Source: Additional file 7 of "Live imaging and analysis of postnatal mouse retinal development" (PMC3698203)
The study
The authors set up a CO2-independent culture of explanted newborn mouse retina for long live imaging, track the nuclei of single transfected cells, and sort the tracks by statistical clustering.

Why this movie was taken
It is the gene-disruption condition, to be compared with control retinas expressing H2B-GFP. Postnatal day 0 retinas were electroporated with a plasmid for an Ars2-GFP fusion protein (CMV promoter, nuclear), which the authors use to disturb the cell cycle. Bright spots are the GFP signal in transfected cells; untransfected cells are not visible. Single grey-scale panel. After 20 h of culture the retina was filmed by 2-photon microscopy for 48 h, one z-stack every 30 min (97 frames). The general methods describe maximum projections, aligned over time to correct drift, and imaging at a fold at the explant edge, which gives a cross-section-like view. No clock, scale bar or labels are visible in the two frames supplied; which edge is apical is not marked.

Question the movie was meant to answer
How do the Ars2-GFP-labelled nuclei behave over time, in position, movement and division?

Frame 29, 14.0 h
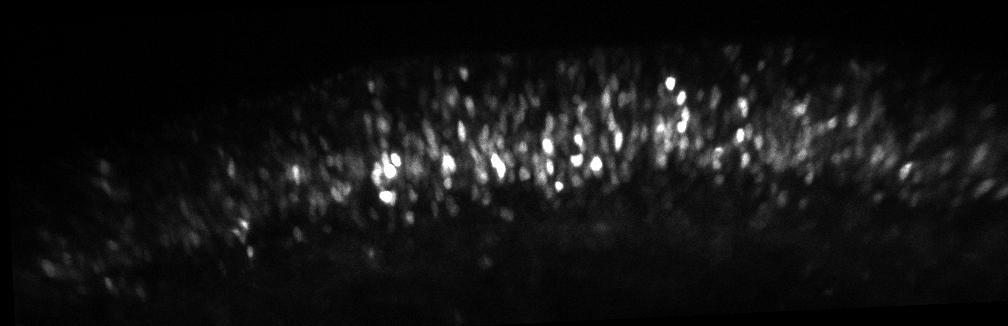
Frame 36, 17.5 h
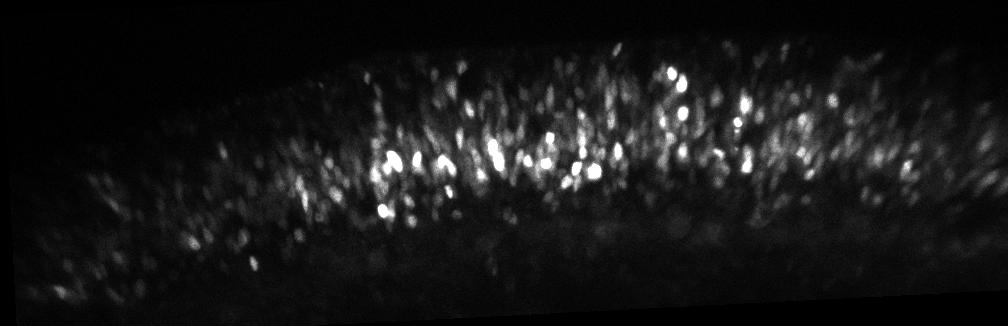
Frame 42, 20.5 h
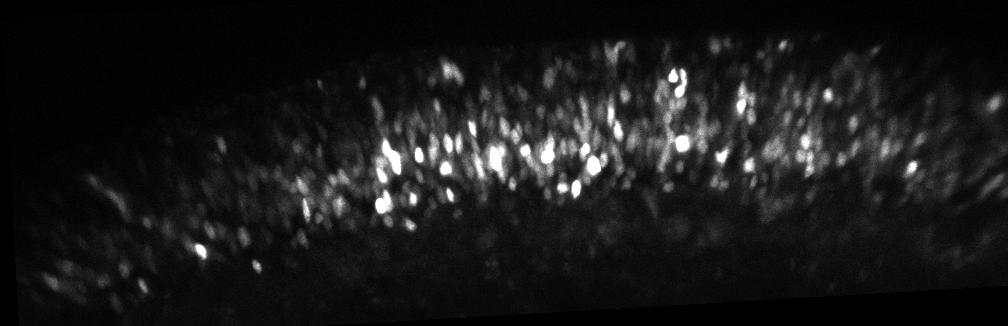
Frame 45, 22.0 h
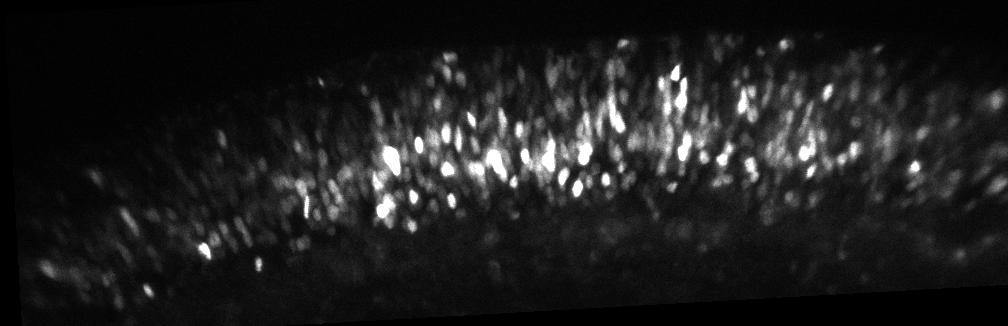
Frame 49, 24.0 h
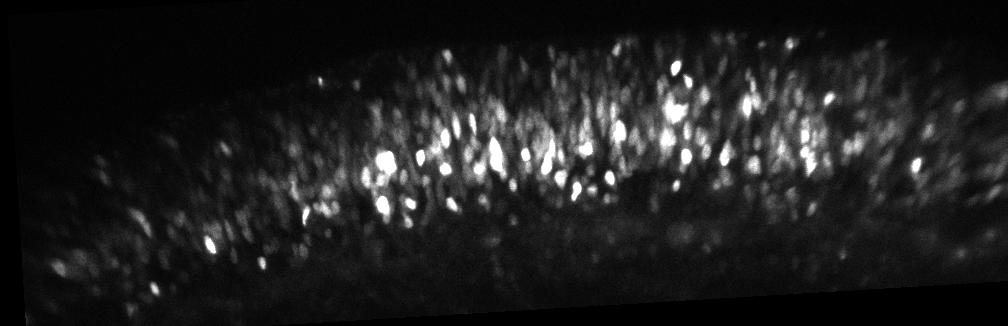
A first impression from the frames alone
Bright nuclei stay just below the probable apical margin for about a day without dividing or returning. From about 14 to 39.5 h the sheets show what looks like one compact, very bright nucleus near the convex margin, keeping pace as that edge moves outward. A second nucleus is near the margin from about 30 h to the end, becoming larger and angular after 39 h. Neither gives a clear pair of daughters. Established: progenitor nuclei come to the apical surface in G2, divide and leave, whereas photoreceptor nuclei settle on that side. Inference: these are either early photoreceptors or cells held before or in mitosis by excess Ars2-GFP. The notes followed the leader closely for only part of this period. Identity could have been swapped in the crowded cluster, especially before 14 h.

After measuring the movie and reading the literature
Bright margin nucleus lingers, then shrinks from view
One very bright nucleus in a cultured newborn retina seems to stay near the outer edge for about a day without visibly dividing and then shrinks and fades from view, but a control retina also has a nucleus that stays near that edge for 22 hours and control nuclei also drop out of view, so neither the stay nor the loss shows an effect of Ars2.

Newborn mouse retinal progenitors carry their nuclei to the apical surface to divide and then move away; photoreceptor nuclei settle on that side. A bright nucleus that waits there undivided could be a young photoreceptor or a cell held up by Ars2-GFP. The decisive tests (raw z-stacks, cell-cycle, photoreceptor and death markers, another Ars2 explant) cannot be run here. The one available test, residence in a control, came out against an Ars2-specific stay.

Two nuclei were examined. The leader is real: a compact bright body in frames 28-82 with no clear daughters. Frames are not repeated and registration is good. Its identity is secure only in frames 59-82; earlier it touches an equally bright neighbour and the tracker breaks at frame 58. It is close to the edge only from about frame 59.

The first reader missed the ending. The leader shrinks and dims from about frame 69 and is gone at frame 83. Saturation exaggerates the early size. Two facts weaken a special meaning: the field dims at the same time, and many tracks lose signal, 10 of 47 in this movie to at most 0.54 and 11 to 15 of 40 to 49 in control intervals. Those counts include linking errors. In the strips, control nuclei usually drop out abruptly at full size, whereas the leader dwindles over hours. Death and loss from the imaged depth are about equally likely.

The second nucleus starts at the margin but sinks deeper at frame 57. Its late enlargement begins when a dimmer neighbour moves into it at frame 80, with a cleft later. Overlap is simpler than growth, though late division is not excluded.

In the H2B-GFP control, 1 nucleus stayed near the outermost nuclei for all 22 h while others divided at that level. Several of the paper's 70 control traces are also flat on the outer side. This shows that such stays occur without Ars2-GFP, not that they are equally frequent.

The paper reports reduced movement and plots no knockdown mitoses, but the items I viewed do not discuss these nuclei. The nearest paper opened describes rod nuclei with long quiet periods. The stay is ordinary, and arrest by Ars2-GFP is unsupported. What remains is one bright apical nucleus that dwindled from view, cause unknown.

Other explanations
1) Leaves the imaged depth, or GFP is lost, without death: about 0.45. For: maximum projection, dimming after 28 h, losses in the control (12 of 46 tracks from frame 14). Against: it shrinks to a sharp small body instead of dropping out abruptly.
2) Settled early photoreceptor: about 0.5 for either nucleus, before the leader's decline. For: position, immobility, control example, published rods with quiet periods. Against: no Crx, Otx2 or Nrl marker; the leader does not remain to the end.
3) Ars2-GFP holds the cell in G2 or M: about 0.1. For: construct used to disturb the cell cycle; the paper plots no knockdown mitoses. Against: no hours-long mitotic figure; unlike ring-shaped mitotic nuclei of Figure S2; similar stay in a control.
4) Nuclei replacing each other: about 0.35 for at least one swap in frames 28-58; low for frames 59-82.
5) Second nucleus enlarges as one cell (for example late mitosis): about 0.2; a neighbour is seen merging at frames 79-80.

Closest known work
Nearest opened: PMC8356022 (passages): live P1-P10 mouse rods move radially with considerable periods of little or no net movement (10-12 h recordings). Same: non-dividing nuclei at the photoreceptor side. Differs: Nrl reporters, no Ars2, shorter.
PMC3698203 (source, opened): same movie; reduced movement with Ars2-GFP, flat control traces; no description of a bright nucleus lingering and fading.
PMC6139133 (opened, passages): P0 Fucci slices; G2 nuclei move apically before mitosis; little neuroblastic-layer death over 16 h, which weakly argues against culture-induced death. No Ars2.
PMC10820749 (opened, passages): zebrafish retina, dying cells including apical ones engulfed and lost from view. Different species and marker.
PMC6197286 and PMC6756072 (not opened, listing only): Ars2 and tumour-cell proliferation.
Left as new: only the shrink-and-fade of 1 bright apical nucleus in an Ars2-GFP explant, cause unknown. One retina-specific Ars2 search gave nothing relevant; one search does not prove absence.

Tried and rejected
Edge line as a precise apical surface: jitters by about 10 px. Small-radius trackers lost the nucleus. First fade test kept 9 of 48 nuclei; wider linking kept 47 of 52, with some linking errors visible in strips. First control seed (83,467) rejected as too small (25-36 px, median 111); replaced by (84,487). Two other control seeds jumped identity. Death as a clear favourite (first put at 0.55) was lowered after the control fade test. Distances are in pixels; no scale was available.

